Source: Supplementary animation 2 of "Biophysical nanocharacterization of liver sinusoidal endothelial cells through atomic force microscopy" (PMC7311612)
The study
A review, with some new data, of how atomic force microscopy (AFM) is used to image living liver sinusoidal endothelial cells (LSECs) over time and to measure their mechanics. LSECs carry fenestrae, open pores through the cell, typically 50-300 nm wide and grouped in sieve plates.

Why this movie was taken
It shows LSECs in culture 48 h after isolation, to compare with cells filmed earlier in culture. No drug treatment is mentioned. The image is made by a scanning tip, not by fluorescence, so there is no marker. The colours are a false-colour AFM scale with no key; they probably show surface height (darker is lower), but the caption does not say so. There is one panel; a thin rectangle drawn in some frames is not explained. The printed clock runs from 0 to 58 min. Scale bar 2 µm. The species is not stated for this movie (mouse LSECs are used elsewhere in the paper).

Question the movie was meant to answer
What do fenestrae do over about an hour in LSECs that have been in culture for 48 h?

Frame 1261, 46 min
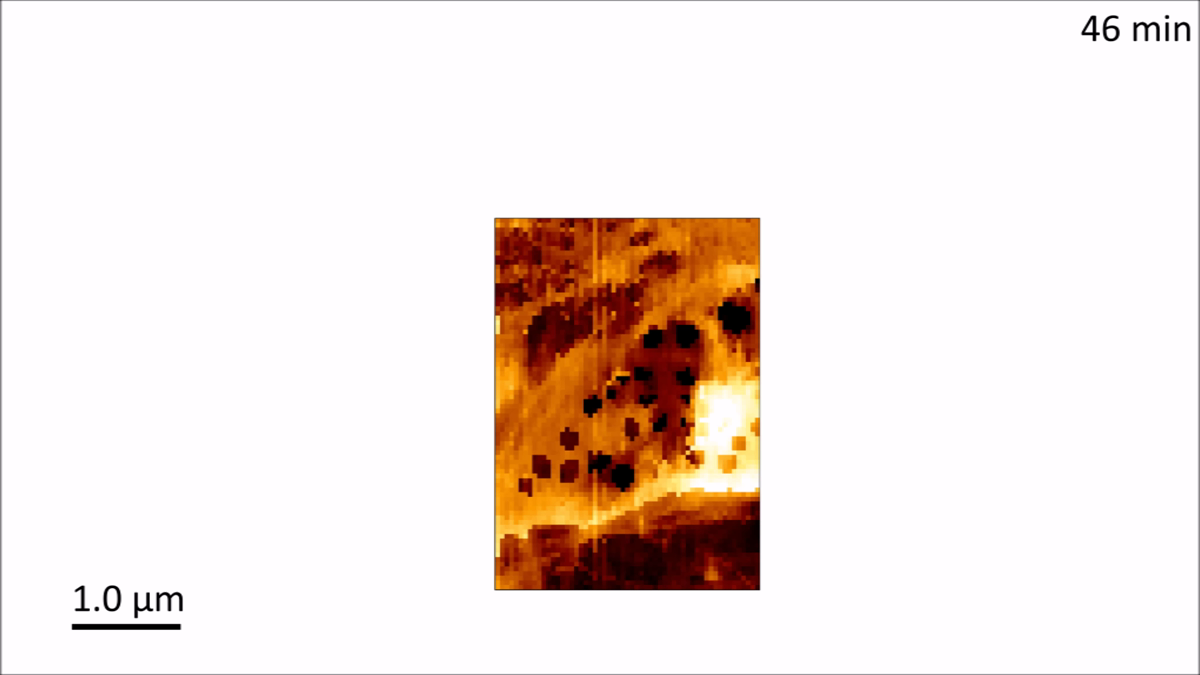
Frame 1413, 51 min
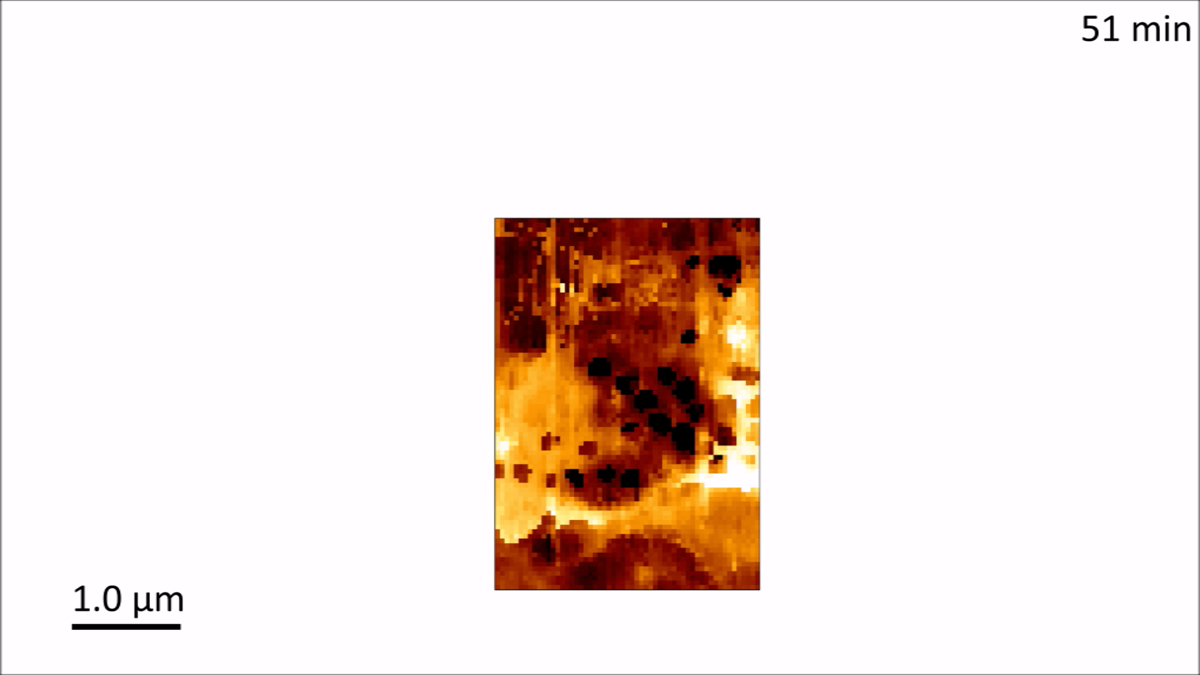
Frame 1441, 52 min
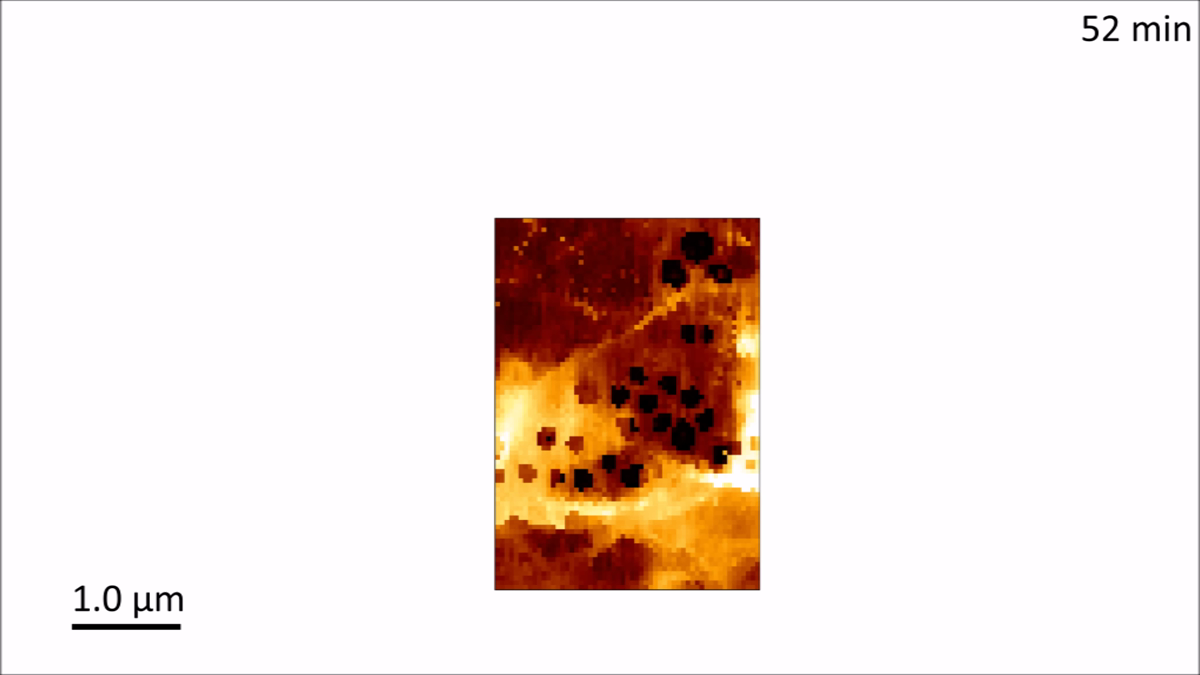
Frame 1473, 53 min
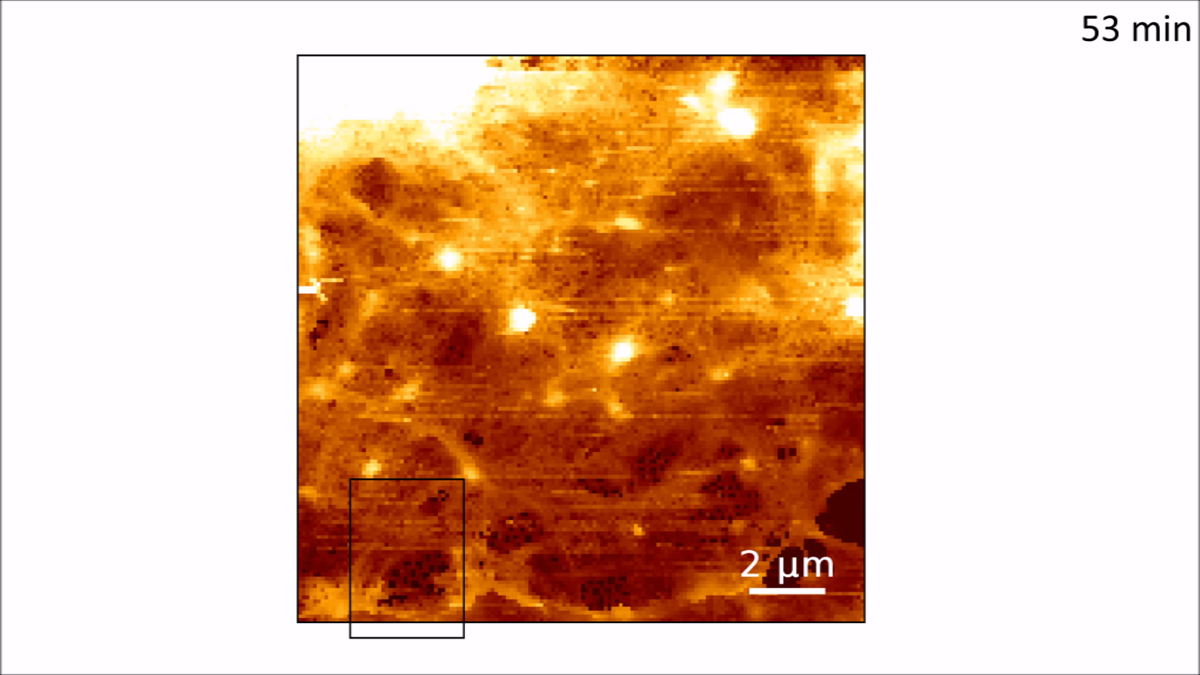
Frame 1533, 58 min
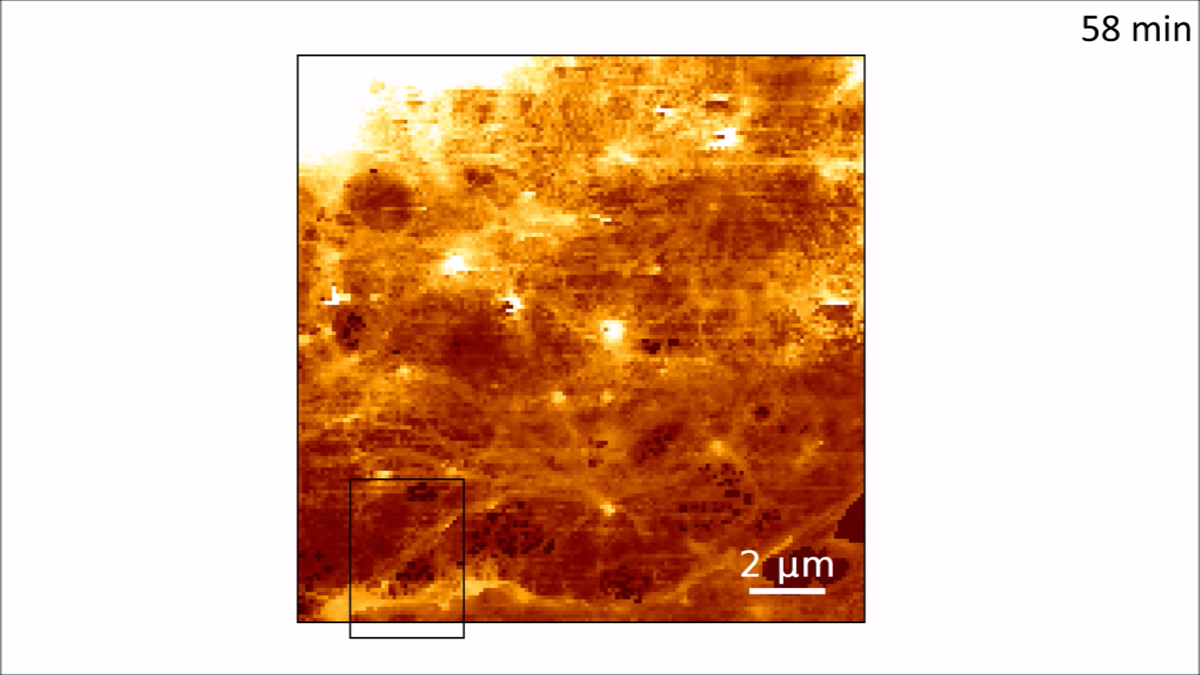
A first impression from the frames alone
Pits in a marginal row deepen one after another, in one direction, then stop. At 44 min only the end pit of the row is deep. At 46-47 min the next one is deep, and by 49 min a set of three is deep, while the remaining pits keep raised floors through 52 min. The order runs along the row from the side facing the low plate. The notes treat these as separate single openings; the sequence suggests a local front, for example relaxing cortical tension or outflow of cytoplasm. The deep set also sits in slightly lower ground later, so thinning that lets the tip reach deeper is a serious alternative.

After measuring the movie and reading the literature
Pits deepen as the cell surface sinks
Three neighbouring pores in a liver vessel cell seem to deepen in turn within about three minutes, but in this film the rim dropped, at least on its low side, in 16 of 17 such deepenings, so a sinking cell surface explains most of it better than pores opening one by one.

What cannot be tested comes first: the colours carry no nm scale, black is clipped, and there is one scan a minute. Whether a shallow pit is closed or only too deep for the tip, and whether floor or rim moves first within a minute, cannot be told here.

Fenestrae are through-holes, and the first reader saw row pits darken in turn and suggested a local front. The sequence is partly there. The end pit is black at 44 min, its neighbour at 46 and the third at 47, not 49; the next keeps a raised floor to 52 min, when the zoom ends. The third dipped once before the second. Three pits, linked by eye, are thin evidence for direction.

I therefore tested the idea on the whole movie with automatic links. A front should deepen pits beside pits already deep. It did not: the 17 deepenings were as far from a deep pit as pits that stayed shallow (p = 0.73), and with rims matched were nearer in only 4 of 16. Surface height did matter. The low-side rim fell in 16 of 17 deepenings and the median rim in 14, against about half of 62 pits that stayed shallow. In 15 reversals the median rim failed to rise once. The link survives removal of image tilt and curvature, so it is not levelling. None of 58 pit observations on the highest rims was deep. Groups also reversed: one plate went from 11 of 14 deep to 1 of 15 as its ground rose.

In the row, a low basin appears around the first pit and widens to the second, with the third at its edge. The simplest reading is that the surface sank locally and existing pores then looked deep. That the surface sank is seen; why is untested.

Several measurements go against this. The first and third pits blackened with high median rims, which a rule trained earlier scored at 0.29 and 0.17. Seventeen of 196 observations on high median rims are deep, and one cluster was mostly deep at 35 min on ground nearly as high as where it was later shallow. The starting rim of pits about to deepen was not significantly lower (p = 0.14). The ESM 1 trend is weak and reverses on its highest rims. Independent reopening of some pores is not excluded.

The source paper does not describe this in its text or six figures. The nearest paper opened, PMC5554186, shows sieve plates spreading after cytochalasin B and uses tip settings that could limit depth. What is left is modest: in one untreated 48 h area, apparent pore depth rises and falls with local cell height.

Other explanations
1. Pit-to-pit opening front: about 7%. For: order P1, P2, P3, and floor before median rim at P1 and P3. Against: no nearness to deep pits in 17 events; P2 not separable; P3 dips early; n = 3.
2. Purely instrumental (tip shape or short force-curve range) with no sinking: about 8%. For: sister work used a 20 nm tip and z ranges of 100-400 nm; shallow pits sit 0.95 (SD 0.28) below their rim. Against: rims fall in 16 of 17 events; one-pixel steps show no sharp cutoff. Settings for this movie are not given. Likely a contributor to the leading explanation.
3. Single pores reopening independently, as the source reports for other experiments: about 10%. For: P1 at 44 min on high ground. Against: rim falls in 16 of 17 events.
4. A lifted sheet, or one lying over another cell, settling on the glass: a form of the leading explanation that colour images cannot separate.
5. Levelling or colour-scale error: rejected as cause of the within-scan relation, but it spoils comparison with 43 min.
6. Wrong pit links in the row: about 15% that at least one is wrong; not exclusive of the others.

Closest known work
Nearest opened: PMC5554186, live LSEC AFM; after cytochalasin B sieve plates widen, new fenestrae appear and a fenestrae-forming centre moves with the expansion; gives tip size and z ranges. Same: local spread of a fenestrated area. Differs: drug-treated, new pores. Left as new: untreated pits of a 48 h cell switching between shallow and deep together with local surface height, both ways.
PMC7311612 (opened): re-opening and blinking, single pores.
PMC11636152 (passages): apparent size depends on load and tip; no depth time course.
PMC12781066 (passages): height zero set from regions within fenestrations; later work, not necessarily used here.
PMC11556108 (passages): cell height outside the nucleus falls after cytochalasin B; drug and genotype.
PMC8473804 (passages): searched terms gave nothing on ordered opening.
PMC5490010 and PMC10959525 (abstracts only): dewetting of large toxin-induced tunnels, different pores.
Zapotoczny 2019a and 2019b, cited for blinking and tracking, were not found and not read; they could hold the same observation.

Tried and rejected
Automatic segmentation first lost or merged P1 and P2; fixed windows replaced it. A fixed per-pixel depth limit: no sharp cutoff. Pore width alone: AUC 0.72, area change in events p = 0.19. Levelling artefact: rejected. Spread to nearest neighbours: not found, p = 0.73. ESM 1 rim test: deep fraction 0.64 to 0.09 from rim below 1 to 2-2.5, but 0.17 in the top class, perhaps contaminated by white gaps and borders; weak support. Starting low rim did not differ significantly between pits that deepened and those that stayed shallow (1.47 v 1.73, p = 0.14). Tracing P1 before 43 min: too ambiguous. Tests that cannot be run: true rim and floor in nm, stiffness at the floor, tip shape, timing finer than one scan.

